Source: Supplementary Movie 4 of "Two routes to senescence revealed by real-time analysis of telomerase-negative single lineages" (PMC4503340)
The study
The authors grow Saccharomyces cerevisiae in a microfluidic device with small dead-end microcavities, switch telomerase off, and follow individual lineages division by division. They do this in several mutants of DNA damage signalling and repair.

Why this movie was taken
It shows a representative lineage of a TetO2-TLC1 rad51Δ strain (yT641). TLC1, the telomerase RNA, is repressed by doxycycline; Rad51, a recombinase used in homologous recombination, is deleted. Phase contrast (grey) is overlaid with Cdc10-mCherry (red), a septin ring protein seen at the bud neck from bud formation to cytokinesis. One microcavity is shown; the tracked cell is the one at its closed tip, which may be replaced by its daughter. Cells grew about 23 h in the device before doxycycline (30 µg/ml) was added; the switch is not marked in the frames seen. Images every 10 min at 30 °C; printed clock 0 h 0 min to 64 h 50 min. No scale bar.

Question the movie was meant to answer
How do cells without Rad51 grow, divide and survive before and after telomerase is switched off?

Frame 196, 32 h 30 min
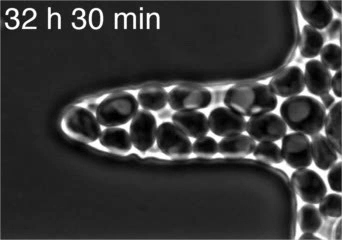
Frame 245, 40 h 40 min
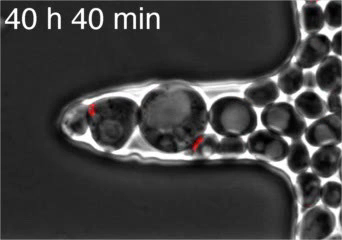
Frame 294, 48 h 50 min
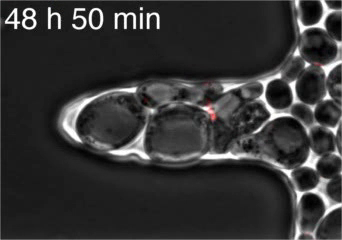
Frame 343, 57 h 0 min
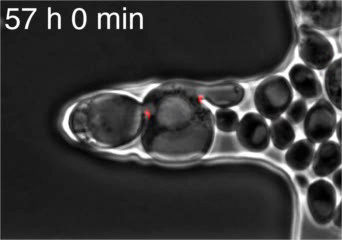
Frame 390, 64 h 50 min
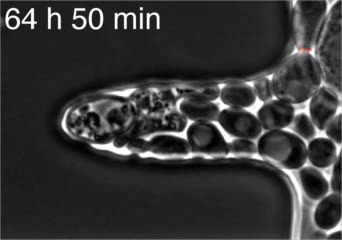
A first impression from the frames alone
Tip cell and arrested giant collapse within the same 10 min. Seen: all become grainy remains between 63 h 30 min and 63 h 40 min, after the tip cell had shown no bud for about 15 h and the giant had carried Cdc10 for more than 14 h. Nearby compact cells survive. The lobe may be part of the giant, so this is at least two units rather than necessarily three cells. Inference: they may share cytoplasm after failed septation. Alternatively one lysis releases vacuolar hydrolases into the closed space, or sudden loss of pressure from one ruptures the other.

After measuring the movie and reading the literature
Giant yeast fails first, then both cells collapse
In one cavity, two swollen, arrested yeast cells collapsed within the same 10 minutes, but one had visibly begun to fail 30 minutes before the other, and in five other touching pairs with no septin ring between them the neighbour did not collapse, so it may be chance.

No test in these data can show why the two cells died: there is no membrane dye, no cytoplasmic marker and only one image per 10 minutes. What can be shown is timing, for one pair.

The first reader saw a tip cell and an arrested giant turn into grainy remains together. That is real. It happens between 63 h 30 and 63 h 40 on a continuous clock. Frame-to-frame change reaches 47 in the tip cell and 57 in the giant, against 1 in blank wall. Compact cells touching the giant survive.

The two did not start failing together. Between 63 h 0 and 63 h 10 the giant's dark cytoplasm turned pale, its darkest tenth going from 34 to 67 at the top and 27 to 68 at the right. The tip cell's right-hand rim stayed dark to 63 h 30. Some results blur this order: the tip area also changed more from 63 h 10, one of its compartments brightened at 63 h 20, and sharpness fell at the left and lower walls though not at the upper wall.

The giant's upper part was the tip cell's last bud. Their ring had gone about 15 h earlier, and the red patch between them traces to a second ring within the giant. Together with the unequal paling this argues against one shared cytoplasm, but does not exclude it: the tip's cytoplasm is a thin rim, and ring loss does not prove separation.

Comparisons reduce the claim. Among six touching pairs without a ring between them in two movies, only this one collapsed together. Neighbours of two earlier collapses here, and of the Movie 2 tip, remained. One pair still joined by a ring did fail together, but its bud's paling is clear by eye only; the darkest-tenth value moved just from 39 to 46. When that pair collapsed, the next cell's vacuole shifted in the same interval and the cell lived. So a collapse can disturb a neighbour without killing it.

I therefore put chance at about 40% and triggering by the giant's implosion at about 35%; pressure and released contents cannot be told apart.

The passages and figures I read (Figs 2, 4, 5; supplement text only) count deaths and plot mother-daughter cycle durations, with no joint collapse found. The nearest opened paper scores the fate of a dying fission yeast cell's last sibling. What is left as new is one timed case. Interest is low to modest.

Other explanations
1. Chance, about 40%. FOR: 5 of 6 unlinked pairs do not coincide; both cells arrested 14-17 h. AGAINST: if the tip's death fell at random in its last 90 intervals an exact match is about 1 in 90 (inference, post hoc, ignores shared lineage).
2. Neighbour-triggered collapse (pressure, osmotic change or hydrolases), about 35%. As above; the mechanisms cannot be separated here.
3. Shared cytoplasm (first reader), about 10%. FOR: mother and bud; a Cdc10 patch at the interface; the ring-linked T1 pair fails together. AGAINST: their own ring was gone about 15 h before; giant pales while the tip rim does not. LIMITS: the tip cytoplasm is a thin rim around a huge vacuole, and ring loss does not prove abscission. The T1 comparison is itself weak: T1's edge clearly pales (darkest tenth 29 to 51) and its bud looks pale by eye, but the bud's darkest tenth hardly changes (39 to 46) and its median (66 to 89) had been as high as 98 at frame 300.
4. Shared timing of death in mother and daughter, about 8%. FOR: correlated cycle durations in the paper. AGAINST: onset differs by 30 min; first giant and D1 do not die together.
5. External shock or focus change, about 7%. FOR: the wall-sharpness drops listed. AGAINST: upper wall and light level nearly flat; other cells persist.
6. Spliced frames: excluded.

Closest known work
Nearest opened: PMC5332158 (Spivey 2017, fission yeast; passages read). Its Fig. 4 scores whether the last sibling of a dying cell continues, dies after one division, or dies undivided (n = 245). Same: fates of close relatives of a dying cell are compared. Differs: species and cause; I found no frame-level order of failure or joint collapse in the passages read. Left as new: one timed case of a touching mother and daughter collapsing in the same 10 min with the daughter paling 30 min before.
PMC4503340 (source; passages and Methods read): correlated mother-daughter cycle durations, not joint collapse.
PMC6230929 (S. cerevisiae photo-oxidation; passages read): sudden volume loss when the membrane is breached; one light-targeted cell, no joint collapse found.
PMC5597794 (fission yeast mortality; passages read): stochastic death, nothing on pairs found.
PMC8623074 (vacuole membrane permeabilisation; abstract in search list only).
Seven searches of titles and abstracts found no report of coupled collapse; this is a limited search.

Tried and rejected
An automatic grain score missed the main 383 collapse, so its silence elsewhere is not used. Fixed boxes with wall registration became unreliable after 380, shifting up to about 3 px; rim minima and direct viewing were used instead, though these too use a fixed centre. Image correlation of 382 with 383 was low even in living areas, so it does not separate death from movement. An earlier version ranked coupling above chance and called shared cytoplasm unsupported; the 1 of 6 count and the weak bud measurement in the T1 pair made me lower both statements. Not possible with these data: dye entry, cytoplasm exchange, sub-minute order, laser killing, a rate over many cavities.

